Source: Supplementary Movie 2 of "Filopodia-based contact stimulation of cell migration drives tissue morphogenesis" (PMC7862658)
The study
The authors remove developing testes from Drosophila pupae 33 h after puparium formation, keep them alive in culture, and film the nascent muscle cells (myotubes) on the testis surface. They combine this with genetic, drug and laser perturbations to study how these cells move.

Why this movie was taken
It is part of the basic description of unperturbed wild-type testes. Myotubes express LifeAct-EGFP, which labels F-actin (shown in grey); the text says a membrane marker, mCD8-RFP, was also expressed for tracking, but no separate colour for it is evident. Coloured squares are positions of individual cells marked by hand in Imaris; coloured lines are their tracks. Colours only tell cells apart. The first frame shows squares over the microscope image, the last shows squares and tracks alone. Such long-term recordings were spinning-disc z-stacks every 5 min for about 7 h; no clock is printed, and playback may include repeats or pauses. The scale bar appears to read 30 µm. The testis surface is curved. Testis ends are not labelled.

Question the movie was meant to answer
How do individual myotubes move over the testis surface, and how do their paths compare with one another?

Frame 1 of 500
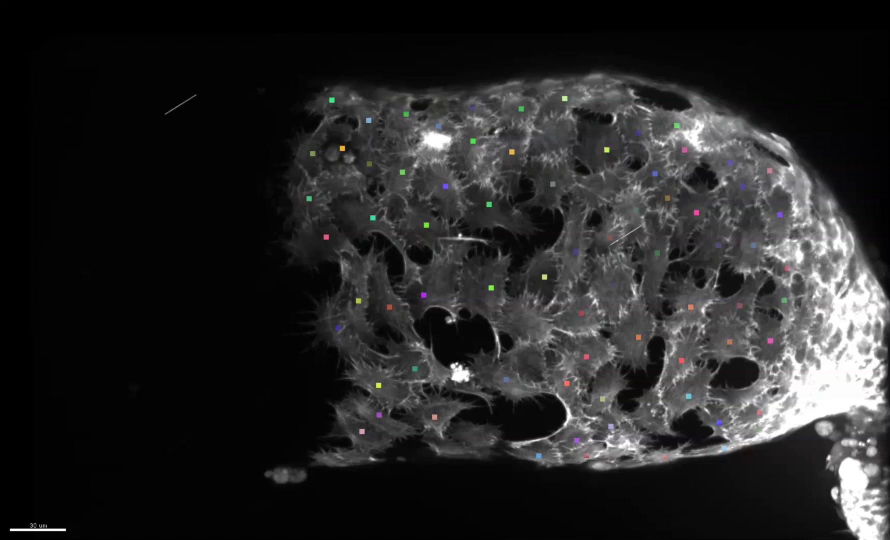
The nascent muscle sheet of a fly testis is caught partway through covering the organ. In normal development, multinucleate myotubes from the genital disc reach the testis base and migrate toward its tip, squeezed between the pigment cells and the surrounding matrix; they later become the circumferential muscle that helps shape the tube. They do this without an epithelium's tight packing, each cell extending actin-based protrusions onto matrix and neighbours.

LifeAct shows the sheet already covering much of the visible surface. Small, crowded myotubes pack the intensely labelled end, probably the base they arrived from, though curvature and overlap also add brightness there. Away from it the cells are broad and flat, and they end at a ragged front beyond which the testis carries no labelled cells. Fine, filopodia-like spikes line the edges facing this free space and interdigitate where neighbours meet, so the cells appear connected yet individually protrusive. Several gaps interrupt the sheet, some rimmed by smooth, actin-rich arcs that suggest edges under tension.

Direction cannot be read from one frame. Following the marked cells will test whether they advance together toward free space, keep their neighbours, or wander individually, and whether front and rear cells differ.

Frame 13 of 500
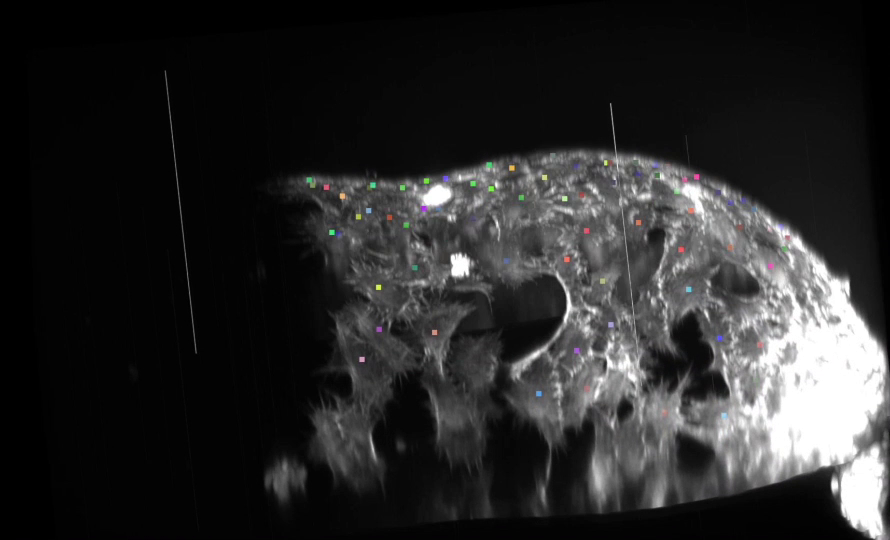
The myotubes have not visibly migrated here: the reconstructed testis is being turned, apparently at a single time point, so marker displacements over this interval should not be read as cell movement. The same cells keep the same neighbours, and the same gaps, including the large one bordered by a smooth actin-rich arc, persist as they swing toward the upper edge and become foreshortened.

The turn shows how the migrating tissue is arranged. The myotubes form a thin, curved shell around the testis, and the marked cells line up along its profile when seen edge-on. On the newly exposed flank, spiky cells and gaps continue, so the sheet is a perforated sleeve and its advance must be judged along a curved surface. The long vertical streaks there are probably blur along the imaging depth, not stretched cells. The crowded end stays very bright from this angle, which fits dense myotubes, though overlapping layers still contribute.

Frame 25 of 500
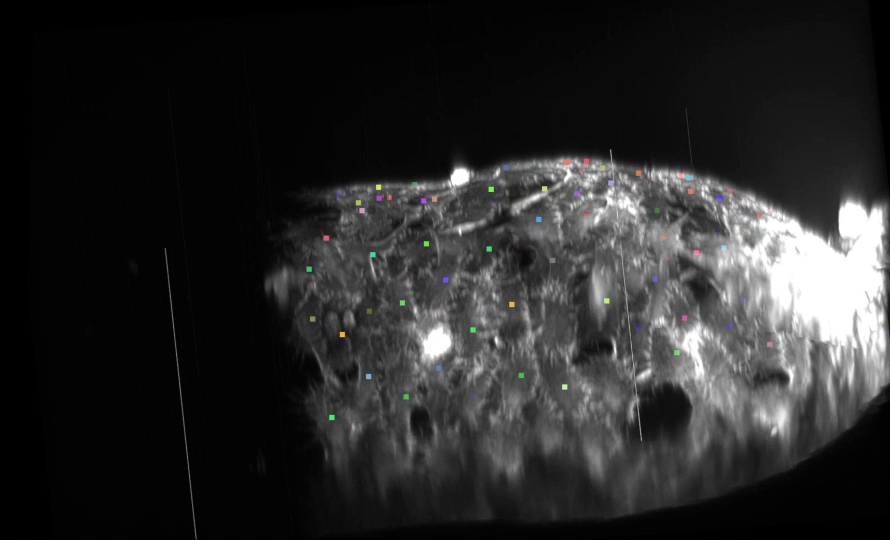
The myotubes still show no detectable migration; the viewpoint keeps turning about the testis's long axis. The marked cells hold their position along that axis while some swing up and others down, as expected when near and far parts of a curved shell rotate together. Migrating cells would not keep such exact axial positions.

Gaps that seem to fill during the turn have not been closed by myotubes. Cells on the two sides are overlaid in projection, which also makes the sheet look denser midway. The large gap with its actin-rich arc survives, now nearly edge-on.

The part of the sheet now in view looks more continuous, with smaller, rounded holes and many short actin spikes between broad cells, so coverage is probably uneven around the circumference. Its front nevertheless reaches about as far along the testis as on the part seen earlier. That fits a fairly even advance around the organ, but only tracking over time can test it.

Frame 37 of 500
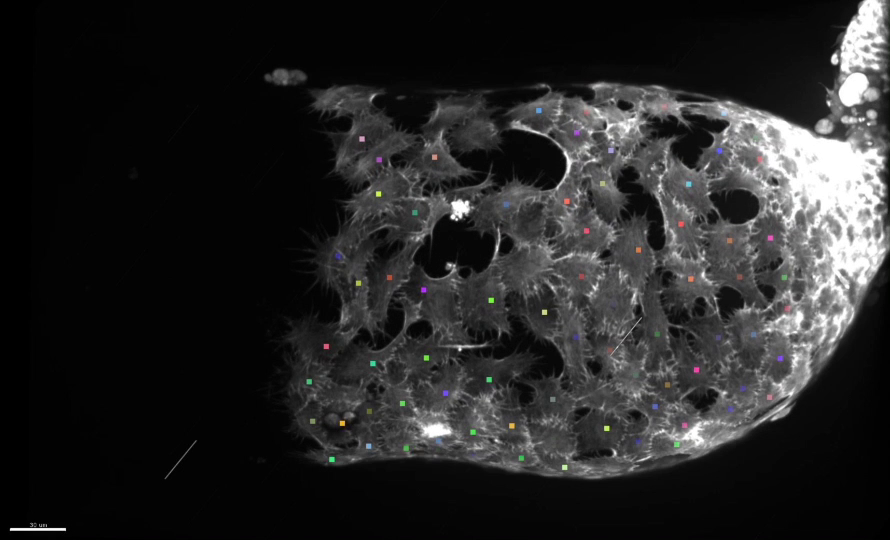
The myotubes are still at what appears to be the same time point. The testis has now made half a turn, so its broad face is seen in mirror image, as if from inside the organ: the marked cells have swapped flanks while keeping their axial positions exactly. The gaps that now seem to open were there before, hidden by foreshortening and overlap, so no cells have retracted or separated.

This view shows that the gaps stay dark through the imaged depth, with no second layer of myotubes behind them. Only one side of the testis was therefore recorded, and what I called a sleeve with an even front around the organ can apply only to that side.

Face-on, the sheet looks like a network of flat cells joined by spiky contacts, with holes up to about a cell's width or more. Some hole edges carry short spikes; others are smooth, concave and actin-rich. A single cell can therefore probably be protrusive on one side and under tension on another, though only time will show whether such holes close or pass from cell to cell. Toward the bright end, myotubes become smaller and the actin forms a fine mesh around small dark spaces, so real crowding, not overlap alone, contributes to the brightness there.

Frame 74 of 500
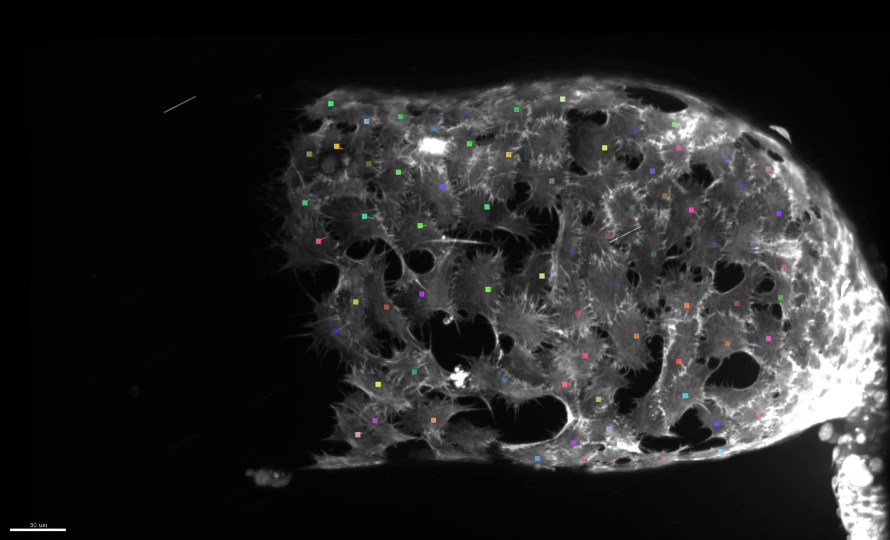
The myotubes begin to migrate only at the very end of this interval. Until then the testis completes its full turn and comes back to the starting view, with every cell, gap and actin arc unchanged, so the swapping of flanks and the filling and reopening of gaps on the way are effects of viewing angle.

The last image is the first new time point. Marked cells step about 2 µm, mostly away from the crowded end, while the spikes along their edges are already rearranged and the rounded gaps near that end have visibly changed outline. Protrusions and hole edges are therefore remodelled within one imaging interval, faster than the cell bodies advance, as expected for actin-rich processes that repeatedly test their surroundings.

The arc-bordered gap and its neighbouring cells persist. One step is too short to tell directed migration from organ drift or back-and-forth shifting.

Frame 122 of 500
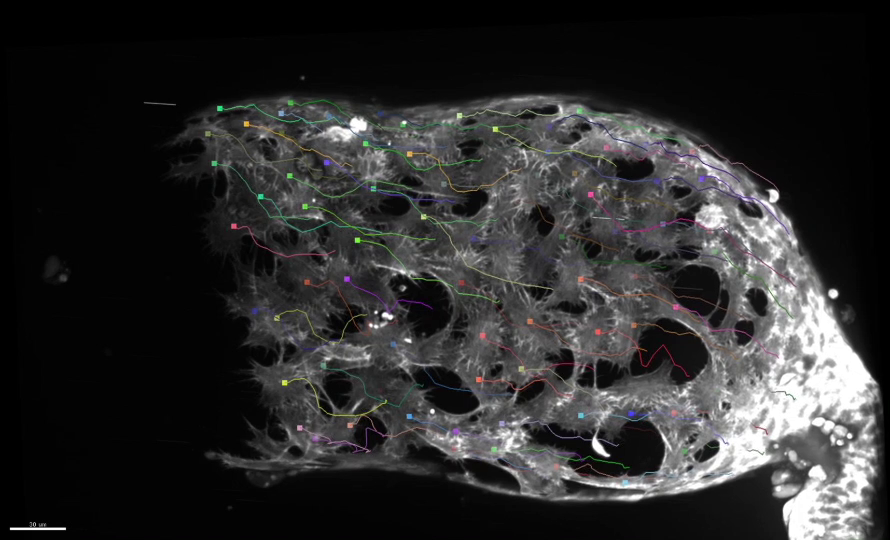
The myotubes are now migrating, and they travel away from the crowded end toward free space. This supports that end as the base. Tracks from front, middle and rear run roughly parallel, and most cells cover about 40 to 65 µm, so cells well behind the edge move too, rather than being a static trail behind leaders. The testis outline slides and turns the same way, so a real part of every path is organ movement.

The sheet moves collectively but not rigidly. Front cells largely keep their neighbours, while some interior cells gain on those ahead and a few lower-flank paths curve or double back. One elongated myotube in the rear half zigzags forward, closes the slit ahead of it and becomes rounder and spiky, while the gap behind it widens. Other rear gaps also enlarge behind departing cells, bordered by smooth actin-rich arcs, probably because cells leave faster than the base resupplies them. Some gaps nearer the front persist and advance with their bordering cells. Contacts probably hold the sheet together, while protrusions into free space bias each cell forward.

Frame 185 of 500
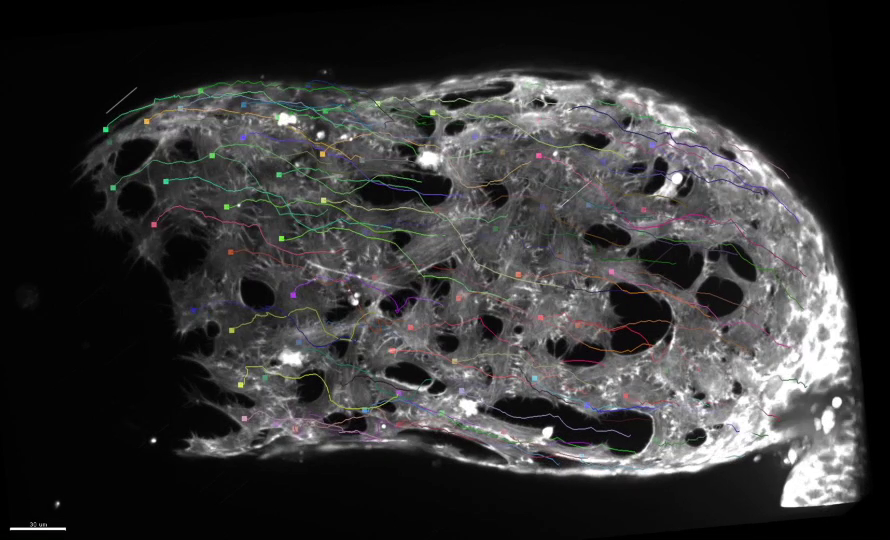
The myotubes keep advancing as a connected sheet, but unevenly. Leaders on one flank travel about 60 µm, roughly twice as far as those on the other, so the front now slants; slight organ turning probably exaggerates this. Interior cells follow on near-parallel paths, so the sheet is stretching and shearing rather than sliding as a block.

Gaps turn over as the cells spread. Rounded holes open and enlarge just behind the faster leaders, while two mid-sheet gaps shrink as spiky neighbours extend into them. Near the base, a thin actin strand crossing a gap fades, leaving one larger opening, while a three-armed bridge nearby persists with concave, actin-rich edges. Contacts there are probably under tension.

Between these gaps and the base, broad spiky cells now occupy part of what was a bright, crowded zone. Myotubes are evidently thinning out and spreading from this reserve, so my suggestion that rear gaps simply reflect poor resupply was too simple.

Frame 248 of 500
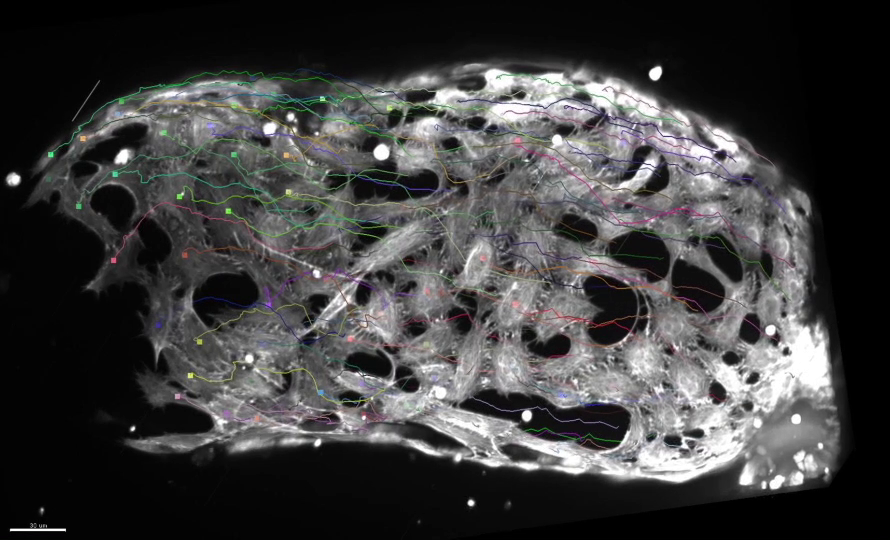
The myotubes keep advancing toward free space, but front and rear now behave differently. Upper-flank leaders gain roughly 20 to 35 µm and lower-front cells about 17 to 26 µm, so the slower flank falls behind much less than before. Many rear cells shift only about 10 to 20 µm, part of it organ drift, so the sheet is being drawn out along the testis.

As it stretches, the rear myotubes become distinct: their bodies turn rounder, with spiky contacts and small gaps between them. LifeAct brightens by a similar fraction at the front, so this is not extra actin at the rear alone; rising reporter level is a possible cause. More holes open beside the base and the bright reserve shrinks toward its corner, supporting continued thinning. Mid-sheet, an obliquely oriented myotube or pair elongates into a straight actin bundle, probably a stretched, tension-bearing cell, although early muscle-like actin alignment is possible.

Gaps remain dynamic. One behind the front widens, while a cell bulges into the large rear gap and notches it. The three-armed bridge survives, but one adjoining gap narrows as another enlarges, so cell contacts are probably rearranging without the sheet breaking apart.

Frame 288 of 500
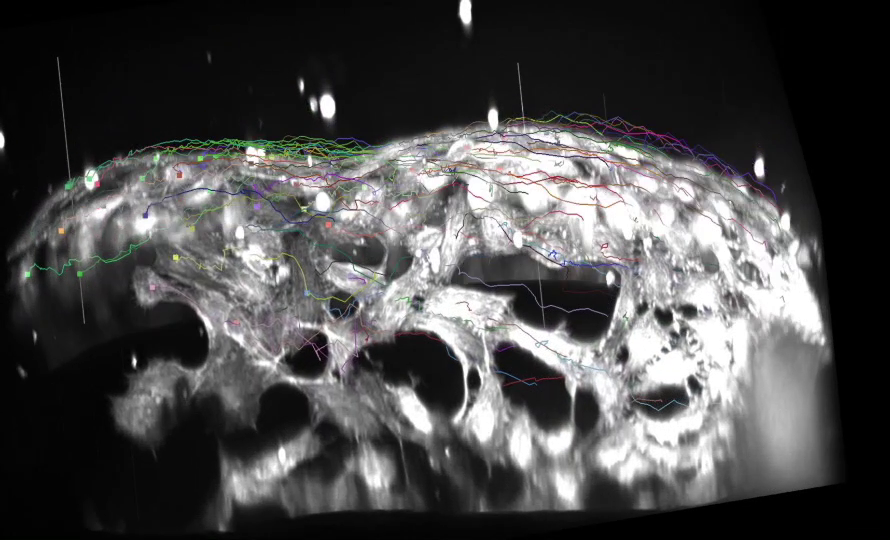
The myotubes make little net progress here, but one cell contact appears to fail. The lower member of the straight, oblique pair shortens from a long strand to a spindle, then to a small, intensely LifeAct-positive body, while the upper cell stays broad and attached to its neighbours. I had suggested a stretched cell or early muscle alignment; for the lower cell, collapse after losing its anchorage now fits better. Death or squeezing out of the sheet is possible, but no marker here tests that. The lobe that notched the large rear gap also draws back, and the gap rounds up again, so a protrusion into a hole need not close it.

The reconstruction is then tilted to show the lower flank, so the late marker shifts are not migration. There, myotubes are pulled into narrow, actin-rich struts with concave edges around large gaps, evidently sparser than on the broad face. This supports uneven coverage, now seen directly on this side.

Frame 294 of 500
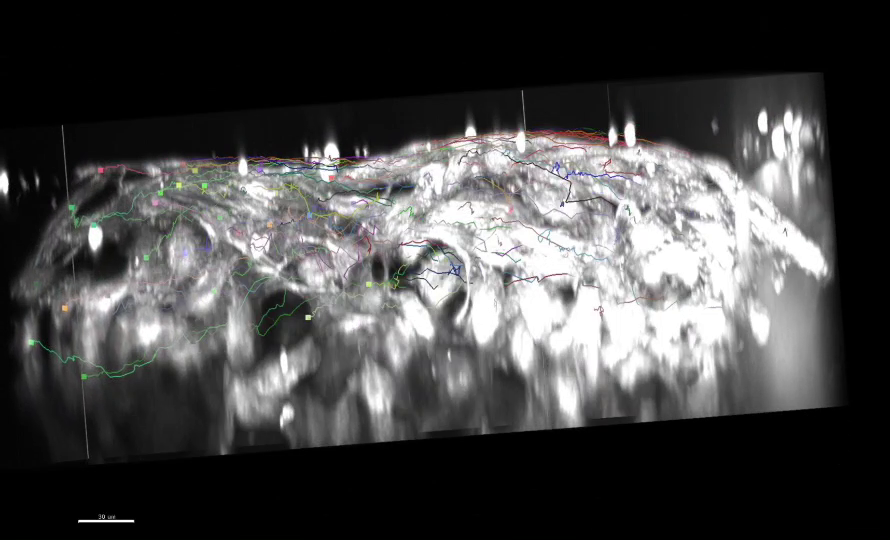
The myotubes show no detectable migration here. The reconstruction keeps turning until the curved sheet is seen almost edge-on, apparently at one time point. The large gaps seem to fill within moments, but no cell closes them: labelled cells on the opposite flank come into line behind them, while the thin, curved actin strand and arc beside one gap keep their shape and attachments as they foreshorten.

Edge-on, the tracks bunch into a thin band along the testis's outer profile. The tracked cells have therefore moved along the organ's curved surface, without obvious departures outward. That fits myotubes confined to a thin layer between the pigment cells and matrix, although neither is labelled here.

Both flanks are now superimposed, and many of the upright bright bodies along the deep edge belong to the upper flank, the one with the leading cells, swinging in behind. They are probably lengthened by blur along the imaging depth. They say nothing about how densely the lower flank is covered; its large gaps and curved strands, seen just before, still support sparse coverage there.

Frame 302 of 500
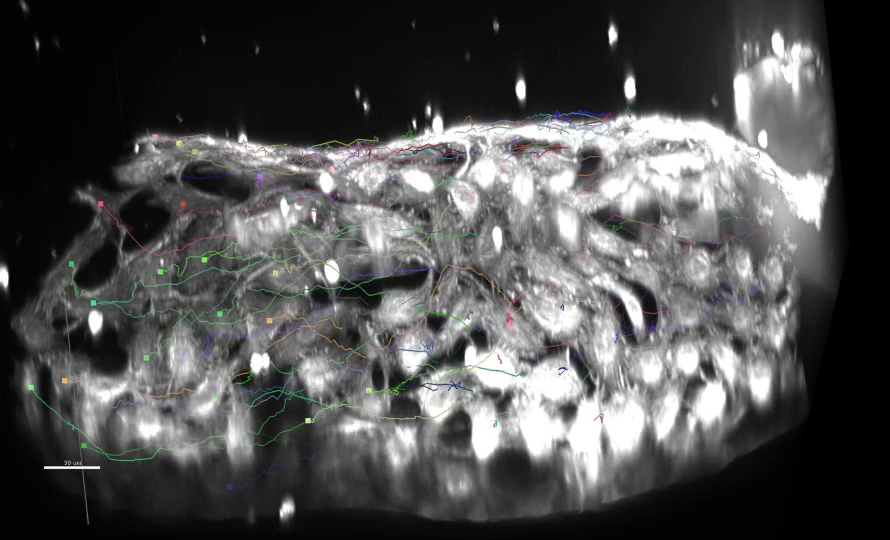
The myotubes still show no detectable migration. The turn has carried on past edge-on, and the upper flank, the one with the leading cells, is now seen through the sheet from its inner side. Gaps seem to open between cells only because they come out of line with the flank behind them.

This view sets front and rear side by side. At the front, flat myotubes stay linked by thin, actin-rich strands around large holes, and their tracks run long and roughly parallel along the testis. Toward the base, rounder, strongly LifeAct-positive bodies look close together. Several tracks there appear short and knotted or lack a marker, but those bright cells lie between us and the paths and probably hide most of them, so the knots alone do not show that rear cells merely jostle in place. One slender, actin-rich myotube lies in a dark gap with little contact along its sides, probably held mainly by its ends.

The well-populated region near the base belongs to this upper flank, so it does not weaken the evidence that the lower flank is sparsely covered.

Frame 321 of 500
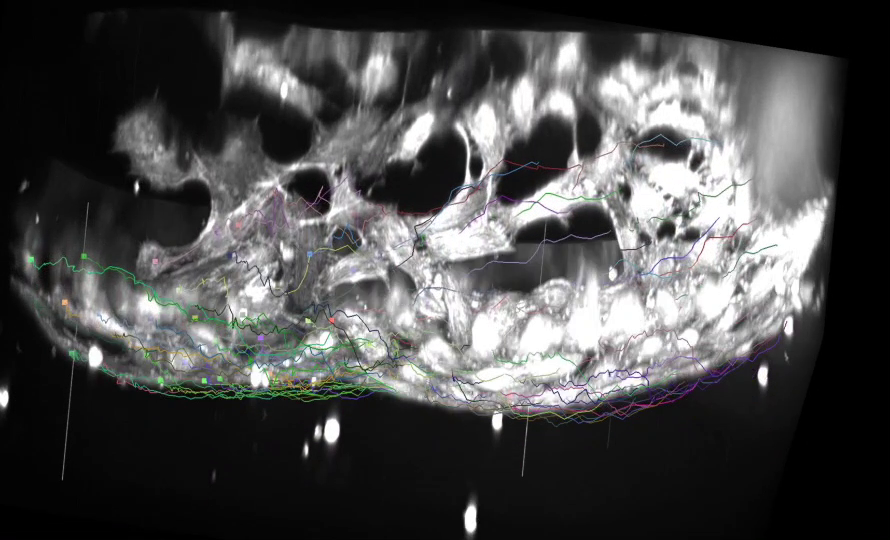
The myotubes are not migrating detectably in this interval. The reconstruction turns past the broad face, seen in mirror image, and on to the lower flank, so cells, gaps and bridges keep their shapes and neighbours as they swing round.

This flank shows what advance leaves behind. Several roughly parallel tracks cross the largest gap, where no cell now lies, so myotubes probably travelled through this area and left it open, though organ drift may shift the paths slightly. Long, actin-rich myotubes aligned with the testis border the gap, and a smooth, nearly straight edge closes its base side. Neighbouring holes are separated by thin, curved actin bridges, probably stretched contacts under tension. Nearer the base, small holes perforate a bright cluster, perhaps an early stage of cells spacing out.

Seen face-on during the turn, rear myotubes are broad and spiky with clear gaps between them, so the rounder, tightly packed look I described came largely from the oblique view. The large gaps here are the same ones seen when this flank was first tilted into view, now from inside the organ. They confirm that it is sparsely covered but add no new region.

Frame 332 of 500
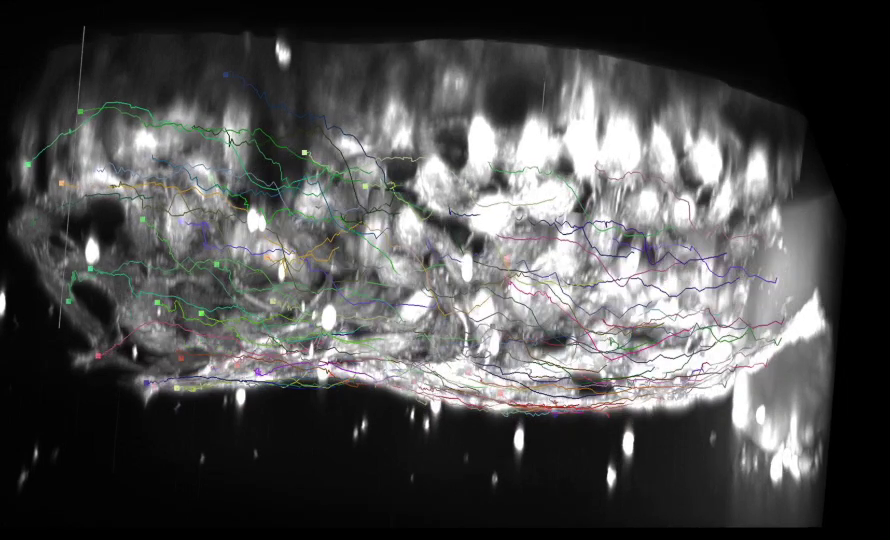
The myotubes are still not migrating detectably. The reconstruction rolls from the gap-rich lower flank to the upper flank, now seen from outside, so the large holes and their actin bridges vanish by foreshortening and by alignment with cells behind them, not by closure.

From this side the cells no longer cover the tracks, and paths near the base that looked short and knotted through the sheet prove to be long: those myotubes did travel. Most run roughly parallel to the testis's long axis, but several bend obliquely around the circumference farther forward, and one front cell ends well apart from the others. The myotubes therefore seem to fan out sideways as they advance, probably because free space lies beside them as well as ahead, although slow organ turning could add to the bend.

Thin, curved actin strands still frame holes at the front, whereas cells nearer the base look denser. The row of tall, bright bodies there is probably myotubes stretched by depth blur, so their height says nothing about shape.

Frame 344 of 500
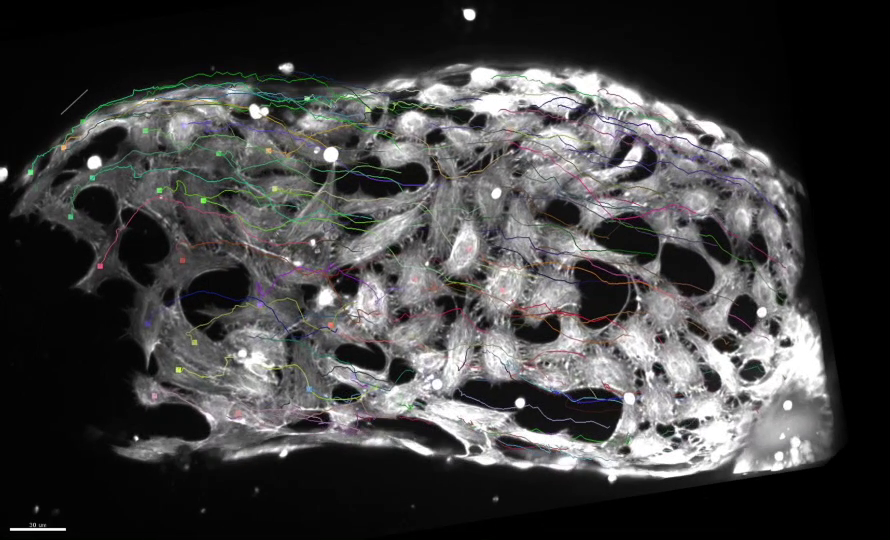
The myotubes are still at one apparent time point. The testis turns back to its broad face, so the gaps that seem to open were only hidden by overlap and foreshortening.

Face-on, the rear half is a mesh of broad, separate cells joined across narrow clefts by many short actin spikes, an arrangement that could let neighbours slide and space out without letting go. Several tracks cross the large rounded gap and lead to cells now on its front side, supporting the idea that it lies where advancing myotubes have passed. Its base-side rim is a thin, smooth actin arc, partly separate from the cell bodies behind it, probably a stretched process or contact under tension.

The dense look near the base in the last view was largely overlap. Some of the sideways bending I read as fanning out was also the testis's curved profile, since upper-flank paths follow its outline here; one front cell's path still veers clearly sideways.

